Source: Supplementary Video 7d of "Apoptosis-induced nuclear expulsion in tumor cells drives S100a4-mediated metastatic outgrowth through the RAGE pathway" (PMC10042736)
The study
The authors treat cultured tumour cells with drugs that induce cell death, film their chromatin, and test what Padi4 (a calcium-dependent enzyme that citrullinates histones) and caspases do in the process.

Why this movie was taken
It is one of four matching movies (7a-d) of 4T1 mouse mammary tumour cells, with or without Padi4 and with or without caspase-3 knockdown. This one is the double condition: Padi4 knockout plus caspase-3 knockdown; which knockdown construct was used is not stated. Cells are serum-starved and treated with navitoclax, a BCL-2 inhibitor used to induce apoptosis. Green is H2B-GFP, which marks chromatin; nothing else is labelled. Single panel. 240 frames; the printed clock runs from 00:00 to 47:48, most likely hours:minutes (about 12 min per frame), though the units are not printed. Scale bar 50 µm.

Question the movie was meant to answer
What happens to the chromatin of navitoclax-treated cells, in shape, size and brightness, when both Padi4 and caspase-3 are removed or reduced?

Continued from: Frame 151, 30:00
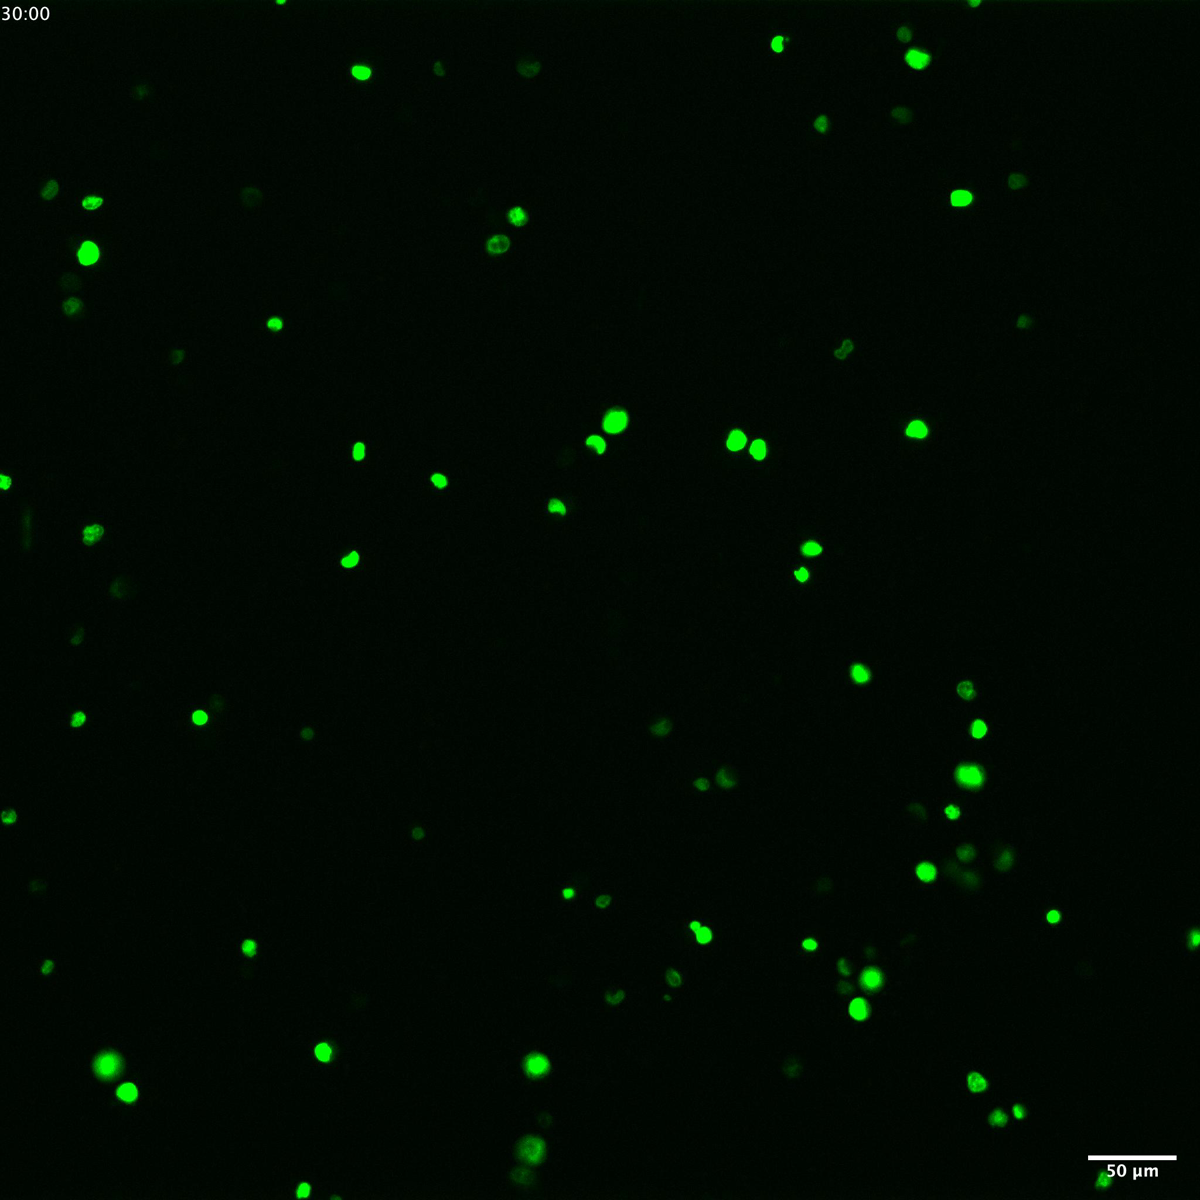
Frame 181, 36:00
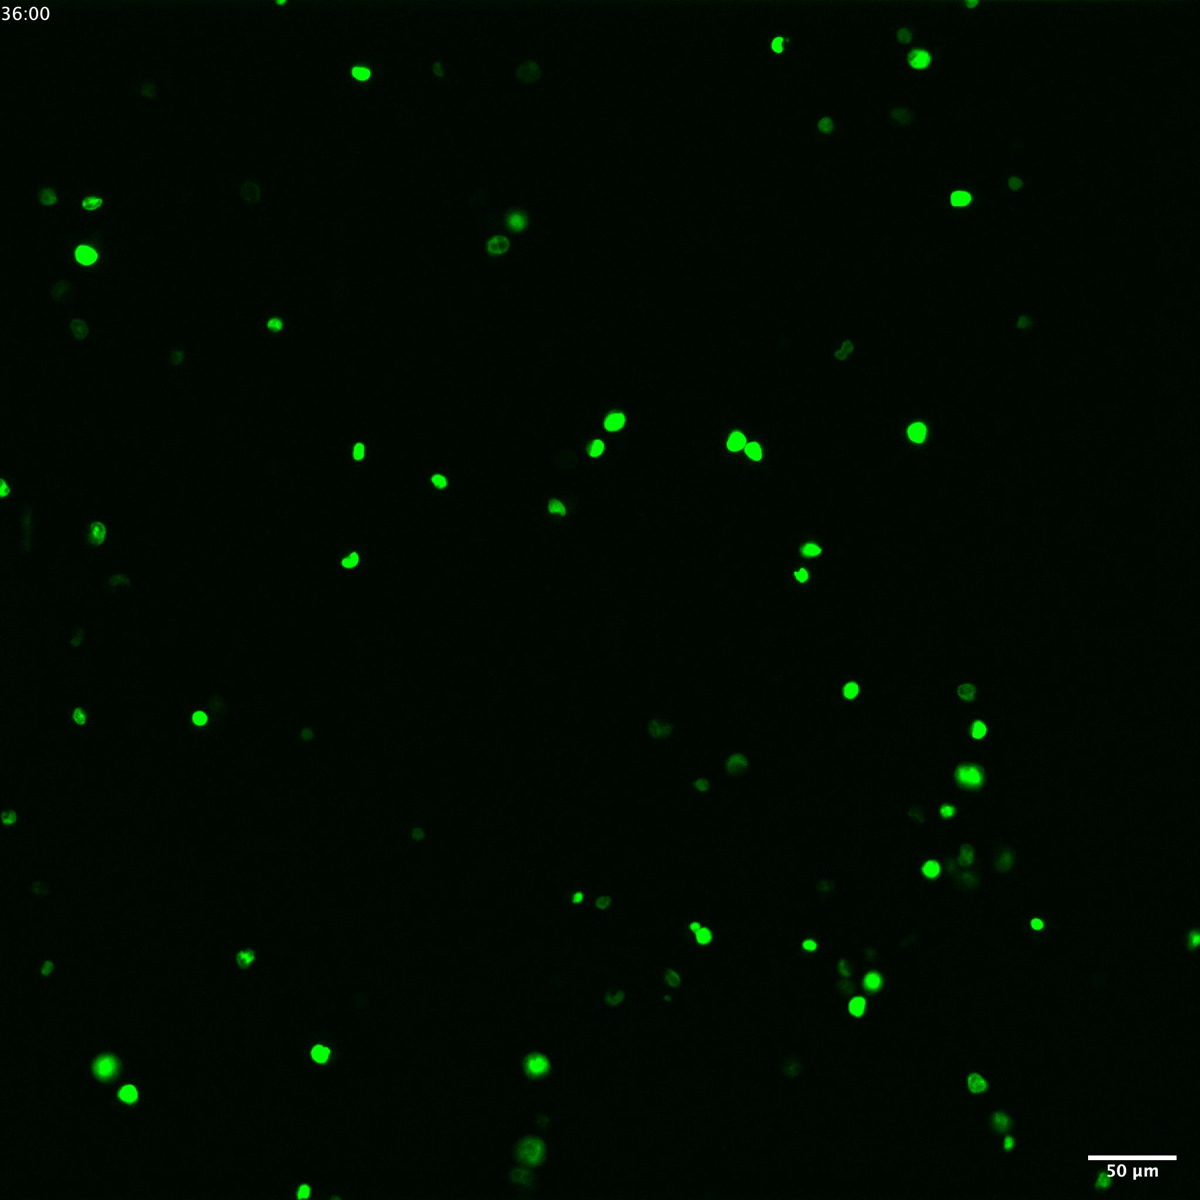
Nuclear arrest continues cell by cell, and one nucleus now offers a sharper candidate for condensation. Above the right-hand chain, it shows separate chromatin patches and a rim at 31:00; by 32:00 it is smaller, smooth and bright, and it stays about 9–10 µm wide and nearly still to 36:00. Loss of texture, shrinkage and arrested movement together fit pyknosis, perhaps through residual caspase-3, caspase-7 or water loss, though saturation could hide texture.

The round, soft-edged state persists in the lower-left pair and in both nuclei near the bottom, without spreading further. The slight narrowing of these bright nuclei is probably not biological, because even motionless nuclei dim by about a quarter over these hours. The softened nucleus in the lower cluster narrows more, to about 12 µm, weakening its swelling reading.

In the upper pair, another nucleus loses its sharp outline from about 34:00; defocus remains possible. A few cells still shift 10–15 µm and reshape their nuclei, but roughly three-quarters now keep one outline. Earlier condensed nuclei remain unfragmented, so condensation here stops short of visible break-up.

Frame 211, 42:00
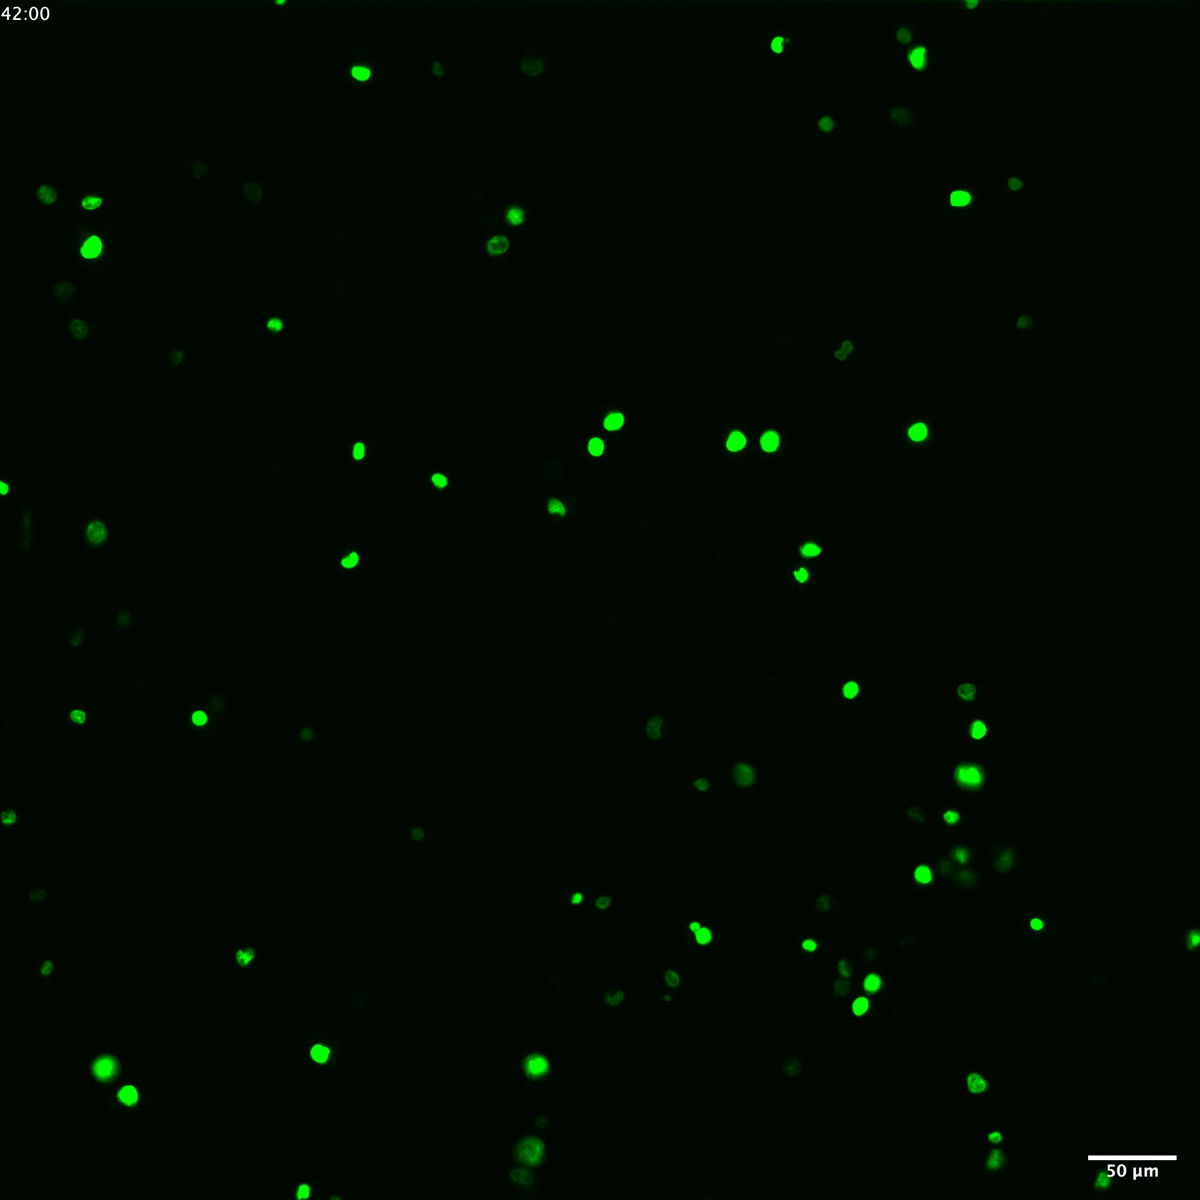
A minority of cells are still changing, and one shows another abrupt chromatin opening. At the left, a patchy nucleus that had been reshaping becomes smooth, dimmer and wider in a single step at 36:36, from about 8.5 to 11.5 µm, and then stops moving. The speed, the loss of patches and the arrest fit decondensation at death, on a smaller scale than the bottom pair; a tilt would be less likely to end its motion.

In the central touching pair, one nucleus leaves its partner between 39:00 and 40:00, is briefly larger, then returns to a compact 10–12 µm and settles. Detachment with brief rounding or a depth change explains that better than chromatin expansion. At the lower right, a small, dense nucleus moves to the other side of its softer neighbour, which keeps reshaping, and elsewhere a round nucleus becomes deeply notched, so some cells are still alive.

The softened nucleus in the lower cluster is now sharp and about 10 µm wide, so I withdraw its swelling reading. The soft and textured nuclei otherwise hold, and the condensed ones stay unfragmented. Most of the population now keeps stable, intact chromatin.

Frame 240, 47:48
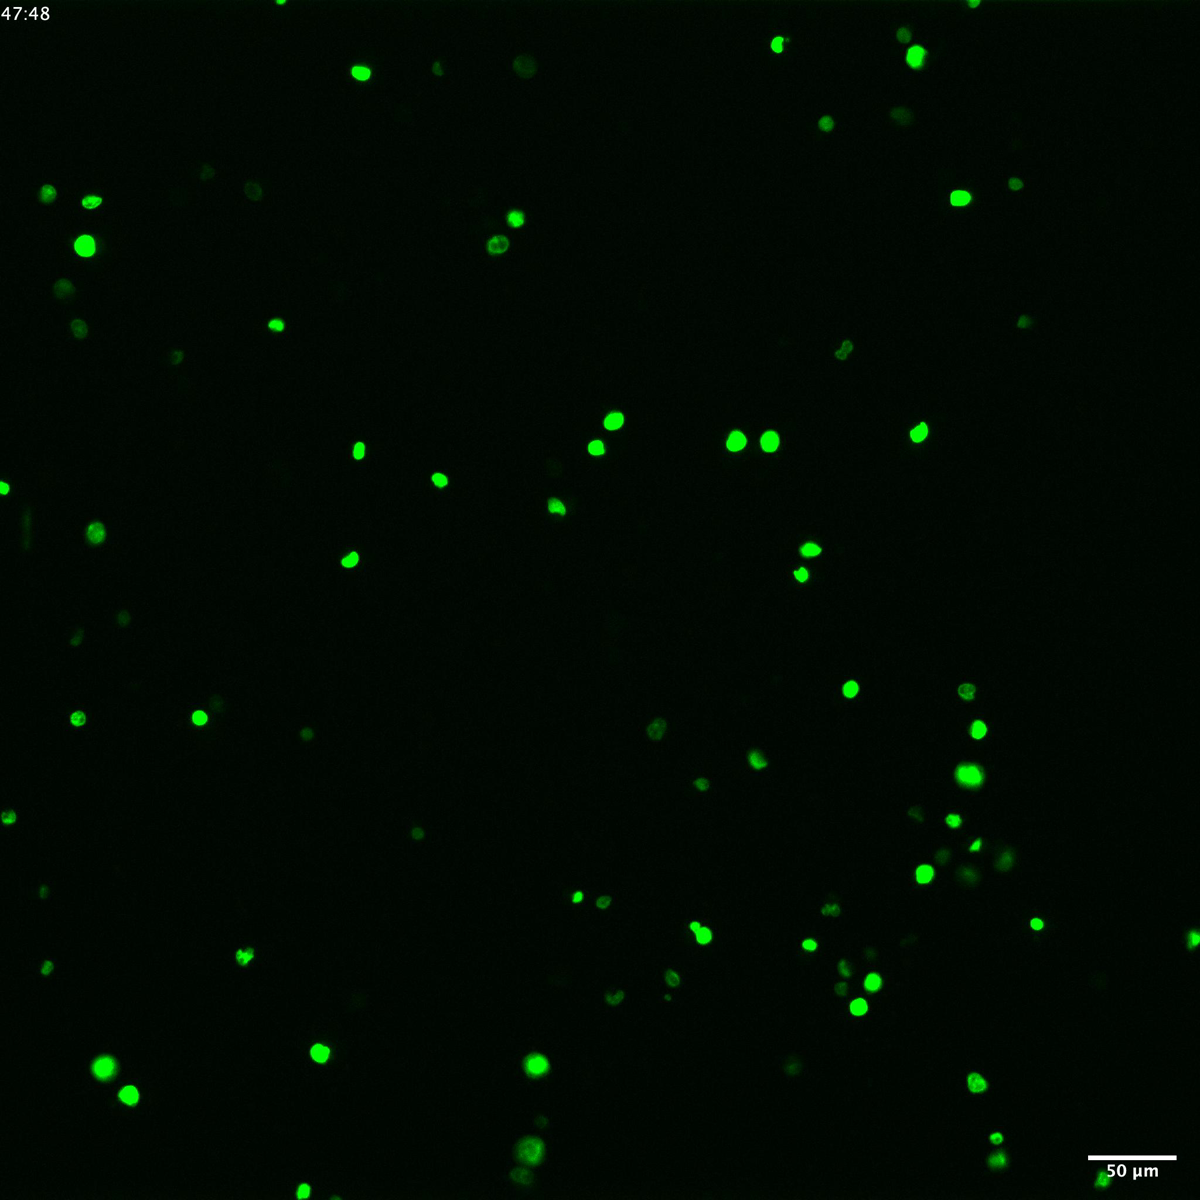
The cells end the movie with chromatin still held in one body in nearly every case. Most nuclei are motionless, and only about one in five still moves or reshapes. In the centre of the lower half, a soft disc about 12–13 µm wide stays diffuse to 46:48, then becomes a sharp, bright crescent by 47:48. A cell turning or coming into focus is likelier than sudden condensation. In the right-hand group, a blurred nucleus becomes a small, dense wedge, perhaps through shrinkage or an edge-on view.

The condensed nuclei remain smooth and unfragmented, the rim-stained oval and dumbbell keep their shapes, and the soft and textured nuclei spread no further. After nearly 48 hours, the double-deficient cells therefore show arrest with compact chromatin, occasional swelling, and no widespread break-up.

Cells lacking caspase-3 can still die, yet miss several nuclear events of apoptosis (PMC2713420), so these still nuclei may belong to dead cells whose nuclear dismantling was blocked. Padi4 loss may further limit loosening. Static living cells cannot be excluded without a death marker.

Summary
Navitoclax blocks BCL-2, BCL-XL and BCL-w, which should free BAX and BAK to open mitochondria and activate caspases. H2B-GFP shows only what follows in the chromatin. Early on, most cells crawled, rolled over neighbours and folded pliable nuclei. Several apparent chromatin clouds (02:48, 06:48, 09:12 and 12:00) became compact nuclei again, so those cells had probably left focus.

The main event is a cell-by-cell arrest. Of 56 nuclei followed from the start, 7 never changed outline, 17 had stopped by 10:00, 29 by 24:00, 42 by 36:00 and 46 by the end. Most stopped as compact bodies, and the typical nucleus ended about a fifth smaller in area than it began. Some condensed sharply just before stopping (07:24, 10:00, 31:12). A few came to rest with chromatin gathered at the rim (about 13:30–15:00). A few others opened or softened within one 12-minute step and then froze: at 02:36 in the right-hand chain, 10:00 and 17:36 near the bottom, 27:24 in the lower-left pair, and 36:36 at the left.

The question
With Padi4 absent and caspase-3 reduced, most chromatin stays in one compact body for nearly 48 hours, smaller and smoother than at the start. I saw no widespread fragmentation and no lasting large-scale release. About five of 56 nuclei widened or took a lasting soft halo, the clearest being the textured one near the bottom, still about 18 µm wide at the end.

The sibling movies give this meaning. With both proteins present (7a), nuclei break into clusters of bright bodies within about 1–3 hours, and many then dissolve into large, dim, round clouds. With Padi4 absent but caspase-3 intact (7c), nuclei still break up within hours, but most pieces stay compact. With caspase-3 knockdown alone (7b), nuclei look like those here: whole, with only a few soft halos. Break-up therefore follows caspase-3, and large-scale expansion is seen only when both are present. Removing Padi4 as well adds little that can be seen once caspase-3 is reduced. This compares one field per condition.

Brightness is weak evidence: bright nuclei saturate, and even motionless nuclei dim by about a quarter around 12–16 and 36–40 hours and then recover, a rhythm shared by all four movies and so probably from the instrument.

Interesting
Arrest without break-up may be death without nuclear dismantling. Cells can die after mitochondrial permeabilisation even without caspase activity (PMC6120664), and MCF-7 cells lacking caspase-3 die yet miss apoptotic H2B phosphorylation and other nuclear events (PMC2713420). I am confident of the arrest, moderately confident that it marks death. A membrane-permeability dye, a mitochondrial-potential dye and an untreated starved control would test this.

Some dim nuclei hold chromatin in a rim for more than a day: an oval in the upper pair and a dumbbell on the upper right keep their shapes from about 15:00 to 47:48. This could be apoptotic condensation stalled before fragmentation, or simply folded nuclei. Confidence is moderate because both stopped moving as the pattern appeared; lamin, DNA and cleaved caspase-7 staining would help.

The abrupt openings share a sequence: active reshaping, a change within 12 minutes, then permanent stillness. Envelope or plasma-membrane failure with water entry could loosen chromatin that remains tethered, without Padi4. Confidence is good for the two nuclei near the bottom, where texture or a rim is in focus, and lower for the haloed ones, which may simply sit higher. Z-stacks with a nuclear-import reporter, lamin label and calcium sensor would test this.

